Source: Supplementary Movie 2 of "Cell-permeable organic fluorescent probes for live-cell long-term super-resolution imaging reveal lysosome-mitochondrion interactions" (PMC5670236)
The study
The authors make dye-labelled lysosome probes, each combining a cell-penetrating peptide, an epoxysuccinyl group that binds cysteine cathepsins covalently, and a fluorescent dye. They test them in living cultured human osteosarcoma (U2OS) cells by structured illumination microscopy (SIM).

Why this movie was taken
It is part of the tests of the probe Lysosome-565 for following single lysosomes over time. Live U2OS cells were stained for 30 min, then kept in growth medium for 4 h before imaging; no other treatment is stated for this movie. There is one panel and one channel: the signal is Lysosome-565 in lysosomes, shown from dark red to yellow-white as it gets brighter. Each SIM frame is built from nine raw images taken over 270 ms, so fast movement can leave patterned artefacts inside objects. Frames are 6 s apart, 28 frames, with the printed clock running from 00:00 to 02:42 (min:s). Scale bar 1 µm.

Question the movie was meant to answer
How do individual lysosomes behave over a few minutes, and do their shape, size, number, brightness or contacts change?

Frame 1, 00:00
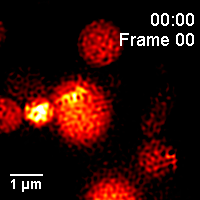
Lysosomes are the acidic, membrane-bound compartments where a U2OS cell breaks down material delivered by endocytosis and autophagy, partly with cysteine cathepsins. Lysosome-565 binds these proteases covalently, so its signal mainly reports labelled enzyme and its degradation products in the lumen, not the membrane or pH. After four hours in medium, the label should mostly be trapped inside, and it can change hands chiefly when organelles exchange content. In other cells, late endosomes and lysosomes meet by transient "kissing" or full fusion, and lysosomes are re-formed from the resulting hybrid organelles (PMC5026700). The movie tests which of these happens to individual lysosomes within minutes.

At the start, the population is heterogeneous. A large, rounded lysosome about 1.8 µm across lies against a smaller one, roughly 0.8 µm, whose lumen is much brighter, probably because its labelled cathepsins are more concentrated. Another neighbour flanks the small one on its far side, making a row of three. Their different brightness suggests that their contents have not mixed freely, so they are close or docked rather than visibly fused. The large lysosome is not uniform either: a patch of concentrated label sits toward its upper edge, perhaps enzyme bound to undigested cargo. A dimmer, round lysosome about 1.3 µm wide sits apart above the large one; the faintest bodies may simply be out of focus. The finer mottling and stripes inside are probably reconstruction pattern, not lumenal structure.

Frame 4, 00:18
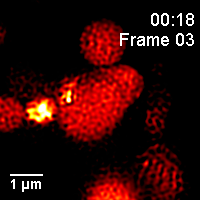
The large lysosome has probably just fused with a dimmer partner that was out of focus. It stays round through 00:12, and by 00:18 it is a blunt, lobe-ended body nearly 3 µm long, so the change took at most about 6 s. A sealed organelle that was only pulled out should narrow and keep its label total. Instead it keeps its width, its area grows by over 40%, its total label rises by about a tenth while its neighbours hold level, and its label per area falls by about a fifth. Old body and new lobe are now almost equally bright, as if added volume had diluted a shared lumen. In the paper's companion movie, two visible lysosomes of unequal brightness fuse into a similar oval within about 12 s. No partner is seen in focus here, so a hidden part of the same organelle swinging into the focal plane, perhaps pulled by motors, remains possible.

The label-rich patch present since the start, which changes shape and position through 00:12, now lies as a bright spot at the old edge. It is probably undissolved, enzyme-rich content, though a separate vesicle could look alike. The bright neighbour keeps its concentrated label despite continued contact, arguing against free mixing. The lobe now nearly touches the upper lysosome, with a dark gap between them. The dim lysosome at lower right has moved about 0.5 µm; its stripes probably reflect motion during acquisition.

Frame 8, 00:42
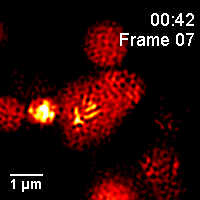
The enlarged lysosome keeps its long, lobed shape, about 2.8 µm long and 1.8 µm wide, for these 24 s. It neither rounds up nor splits. Such slow relaxation fits a newly fused organelle, whose membrane is now ample for its volume, but sustained motor pull or crowding by neighbours could also hold the shape.

The mobile element is the label-rich content. It is a cluster rather than one point: two spots about 0.5 µm apart can be told apart at 00:24. The cluster shifts by about 0.3 µm overall through 00:36, then its brightest spot moves roughly 0.5 µm by 00:42, to well inside the old body. Because it stays within the organelle's outline, it is probably undigested, cathepsin-rich material moving in a fluid lumen. A small vesicle crossing above or below would look similar. Its changing stripes indicate motion during acquisition, not real filaments.

The dim lysosome at lower right also shows a bright spot that shifts between frames.

The bright neighbour and the upper lysosome remain distinct, with no sign of bulk content transfer. The large and upper lysosomes both dim, by roughly 15 and 25%, which suggests bleaching rather than label loss from one organelle.

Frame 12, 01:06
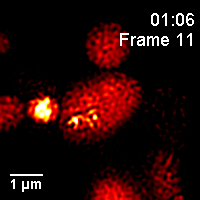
The large lysosome is now relaxing. Its lobed outline fills out into a smooth oval, mostly by 00:54, and by 01:06 it has shortened slightly, to about 2.7 µm, with a small loss of area. Membrane tension and bending stiffness would favour this smoothing. It is what a fused pair of lysosomes should do as the composite rounds up, and it weakens the idea of a sustained pull; without a visible partner, fusion is still not proven.

The label-rich content lies as two main clumps about 0.5 to 0.6 µm apart. The outer one, nearer the bright neighbour, hardly moves, while the inner one shifts by a few tenths of a micrometre without a steady direction. Both stay inside the lysosome's outline. The outer clump may be held at the membrane or be part of a larger aggregate, with the rest jostling in a fluid lumen; neither dissolves nor leaves. Motion stripes blur their true shape.

The bright neighbour stays alongside the large lysosome. The signal between them was lower than in either organelle from the start and only deepens gradually, so the two edge apart, if at all, by less than the imaging can firmly resolve. The neighbour stays bright, so this long proximity shows no bulk content transfer. In other cells, most tethers between lysosomes likewise end in untethering rather than fusion (PMC9437119). The upper lysosome also remains separate.

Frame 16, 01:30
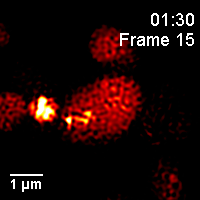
The enlarged lysosome rounds up further, then partly deforms again, so its membrane is yielding to changing forces rather than simply relaxing. It is nearly round by 01:18, about 2.3 µm across, but by 01:30 it tapers toward the bright neighbour. Slow rounding after fusion would not by itself predict this reversal; renewed pull, probably from motors or a tether, would. This does not count against fusion at 00:18, because a fused organelle can be pulled as well.

The two label-rich clumps persist. One stays at the lysosome's edge nearest the bright neighbour while the other shifts a few tenths of a micrometre around it. The edge clump could be stuck to the inner membrane, or could be a small docked vesicle, so its lumenal position is less certain than I suggested.

At 01:30 the upper lysosome abruptly has a smaller round body with a faint flank extension, and its gap from the large one widens. Tilting, deformation or early tubulation could explain this; one frame cannot show fission. The lysosome at the lower border mostly leaves view by 01:12, while the bright neighbour keeps its label.

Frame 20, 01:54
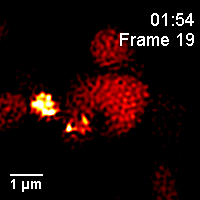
The large lysosome is being reshaped around something that excludes labelled cathepsin. A small dark slit beside the clumps at 01:36 becomes a round, label-free cavity about 0.9 µm wide by 01:42, with no label detectable at its centre and bounded below by only a thin, faint rim. By 01:48 it opens to the outside, leaving an arch, and by 01:54 it narrows to a notch. That opening favours an indentation, perhaps by an unlabelled organelle pressing in or by the lysosome bending around it. A label-free vacuole inside the lumen, or failed engulfment, remains possible. The organelle's total label changes little, so it is being displaced rather than lost.

The label-rich content, seen as three spots at 01:36 and 01:48, stays on one side of the cavity, then lies in a dimmer lobe next to the brighter, rounder main body (about 1.7 µm). The two are still joined by weak signal, so this could be an early constriction or simply a thinner, tilted lobe, but fission is not shown.

The upper lysosome's body is compact again at 01:36, when its flank signal almost disappears, and it later moves back toward the large one. The faint flank signal returns from 01:42 and strengthens by 01:54, so tubulation, or a dim neighbour there, stays open. The bright neighbour stays distinct.

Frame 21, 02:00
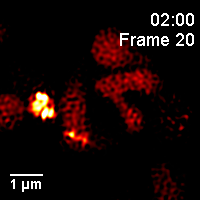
The large lysosome now appears to divide. The notch seen at 01:54 becomes a label-free gap running right through, at least 0.3 µm wide, on the spot where the cavity stood at 01:42, so whatever excludes the label there may be helping to part the lobes. The weak signal joining them has gone within 6 s, which supports the early constriction I raised earlier. The split is unequal: the dimmer part, about 0.8 by 2 µm, keeps the label-rich clumps, which suggests that they travel with that portion as cargo or attached vesicles.

The other part loses its round shape and becomes a bar with a thin neck, about 0.3 µm wide, leading to a small bulb. The label along the neck suggests a connected lumen being drawn into a tubule, probably by motors and membrane-bending proteins, as in lysosome tubulation elsewhere. A second division there has not occurred.

More than a third of the organelle's visible label (about 38%) vanishes in this single step while the bright neighbour holds steady. Bleaching cannot do that so fast, so part of the organelle has probably tilted or moved out of focus, or has emptied elsewhere. A connection too thin or out of focus to see could therefore still join the two parts. If two lysosomes merged at 00:18, this could be the start of their separation.

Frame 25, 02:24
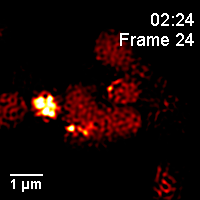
The lysosome that seemed to divide at 02:00 is remodelling further: one product separates while others come back together. By 02:06 the thin neck has gone, the bulb has swollen into an oval about 1.2 µm long, and the bar has become a round body about 1 µm wide plus a small fragment. This supports fission at the neck, although a hidden thread is possible. The pieces now ring a label-free space that has stayed in nearly the same place since 01:42, as expected if an unlabelled body sits there.

The oval then extends toward the clump-bearing part. A faint bridge along the outer side of the ring shows at 02:12, and by 02:24 the space fills and they form one body about 2.3 µm across with label continuous over the junction. This could be re-fusion or overlap. It could also be a junction that was never cut but lay out of focus: the group's visible label recovers by about a quarter from 02:00 despite bleaching, so some of the organelle had been out of focus then. My division at 02:00 is therefore less certain. Both clumps stay on their original side.

The round body and fragment meet at a bright spot already present on the round body at 02:06, leaving one small lysosome by 02:24, probably through fusion or overlap. The upper lysosome's flank extension persists toward it, reviving tubulation, though a faint neighbour could look similar.

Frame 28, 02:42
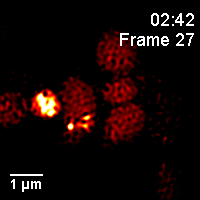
The joined lysosome comes apart, this time lastingly to the end of the movie. Between 02:24 and 02:30 a label-free gap, about 0.3 µm wide, opens between its lobes and is still there at 02:42. Contact was clearly continuous only at 02:24, so this could be kiss-and-run, brief overlap, or the final cut of a junction that had been partly out of focus. The lobes are equally dim apart from the clumps, so I cannot tell whether soluble content passed. Stable re-fusion did not follow.

The clump-bearing part, about 1 by 2 µm, keeps the label-rich material, again resolved into three spots as at 01:36 and 01:48, so cargo is inherited unequally. The other part rounds to about 1.2 µm, probably because pulling has eased. The small lysosome lies against it, yet a dip in label marks their boundary, so they look like touching but distinct organelles. Its bright spot appears at the opposite edge by 02:30 and is gone by 02:36, perhaps dispersing or leaving focus.

The upper lysosome's extension is gone by 02:30 while its body is broader, which suggests retraction or a change of tilt; in other cells, tubules often retract into the organelle they came from (PMC5026700). No tubule release is seen. The bright neighbour still keeps its label. Overall, one large lysosome, probably a hybrid formed by fusion at 00:18, has yielded three.

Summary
Lysosomes are acidic compartments that digest cargo, and Lysosome-565 marks their cysteine cathepsins, so its signal follows lumenal enzyme rather than membrane. In other cells, motors, tethers, fusion and fission continually reshape them. Here, one rounded lysosome about 1.8 µm wide became a lobed body nearly 3 µm long between 00:12 and 00:18. Its area grew by over 40% without narrowing and its total label rose while label per area fell, so it probably fused with a dimmer partner outside the focal plane. It relaxed to nearly round by 01:18, then deformed again by 01:30, which suggests changing forces. A label-free indentation or cavity appeared at 01:42, and a label-free space stayed there until 02:18. By 02:00 a gap at that site separated the part holding label-rich clumps from a part with a thin neck. That neck was gone by 02:06. Two lobes appeared joined at 02:24, then parted by 02:30 and stayed apart to 02:42. Three bodies now occupy the original lysosome's place, which fits the authors' description of one hybrid organelle splitting into three lysosomes. The bright neighbour kept its concentrated label throughout, so proximity alone did not mix contents. Most other lysosomes dimmed, probably mainly through bleaching.

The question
The movie answers partly. Shape and position clearly change within seconds to minutes (00:18, 01:30, 02:00), while the bright neighbour stays comparatively round; the upper lysosome does so apart from a faint extension that comes and goes between 01:30 and 02:24. Contacts between the dividing parts come and go, but the bright neighbour stays within about 0.2 µm of the large lysosome or its clump-bearing part throughout, so no clear loss of that contact is shown. Visible number and size change, with one large body replaced by three smaller ones (02:00 to 02:42). The exact moment of each cut is uncertain: over a third of the visible label left the focal plane at 02:00 and some returned by 02:24, so the 02:00 gap may have hidden a connection. The joining at 02:24 and parting at 02:30 could be kiss-and-run, overlap or final scission. Slow brightness changes cannot be separated from bleaching and focus. One region of one cell cannot establish typical behaviour.

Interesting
The label-rich clumps were in the large lysosome from the start, before its enlargement, and stay with one part after 02:00. Undigested, enzyme-rich cargo may be inherited unequally at division, leaving the other lysosomes with mostly soluble content. I am moderately confident of the unequal distribution, less so that the clumps are lumenal. Membrane labelling (LAMP1) with fast volumetric imaging, plus a cargo dye, would test this.

A label-free cavity opens into a notch at 01:42 to 01:54, and the split then runs through the same spot. An unlabelled organelle may indent or help divide the lysosome. In other cells, ER contacts promote lysosome fission (PMC8302662), and ER-associated actin marks the fission sites (PMC11245118). This is a guess. Imaging ER, mitochondria or endosomes together with LAMP1 could identify it, and disrupting the contacts would test cause.

The bright neighbour stays intense while the large and upper lysosomes lose about half their displayed signal. It may hold densely packed or aggregated enzyme, or be a less fusion-competent lysosome. Confidence is low, because a third to a half of its core is usually at the top of the display range, which could hide bleaching. Raw intensities, pH and protease-activity sensors, and photoactivated content-transfer assays would help.

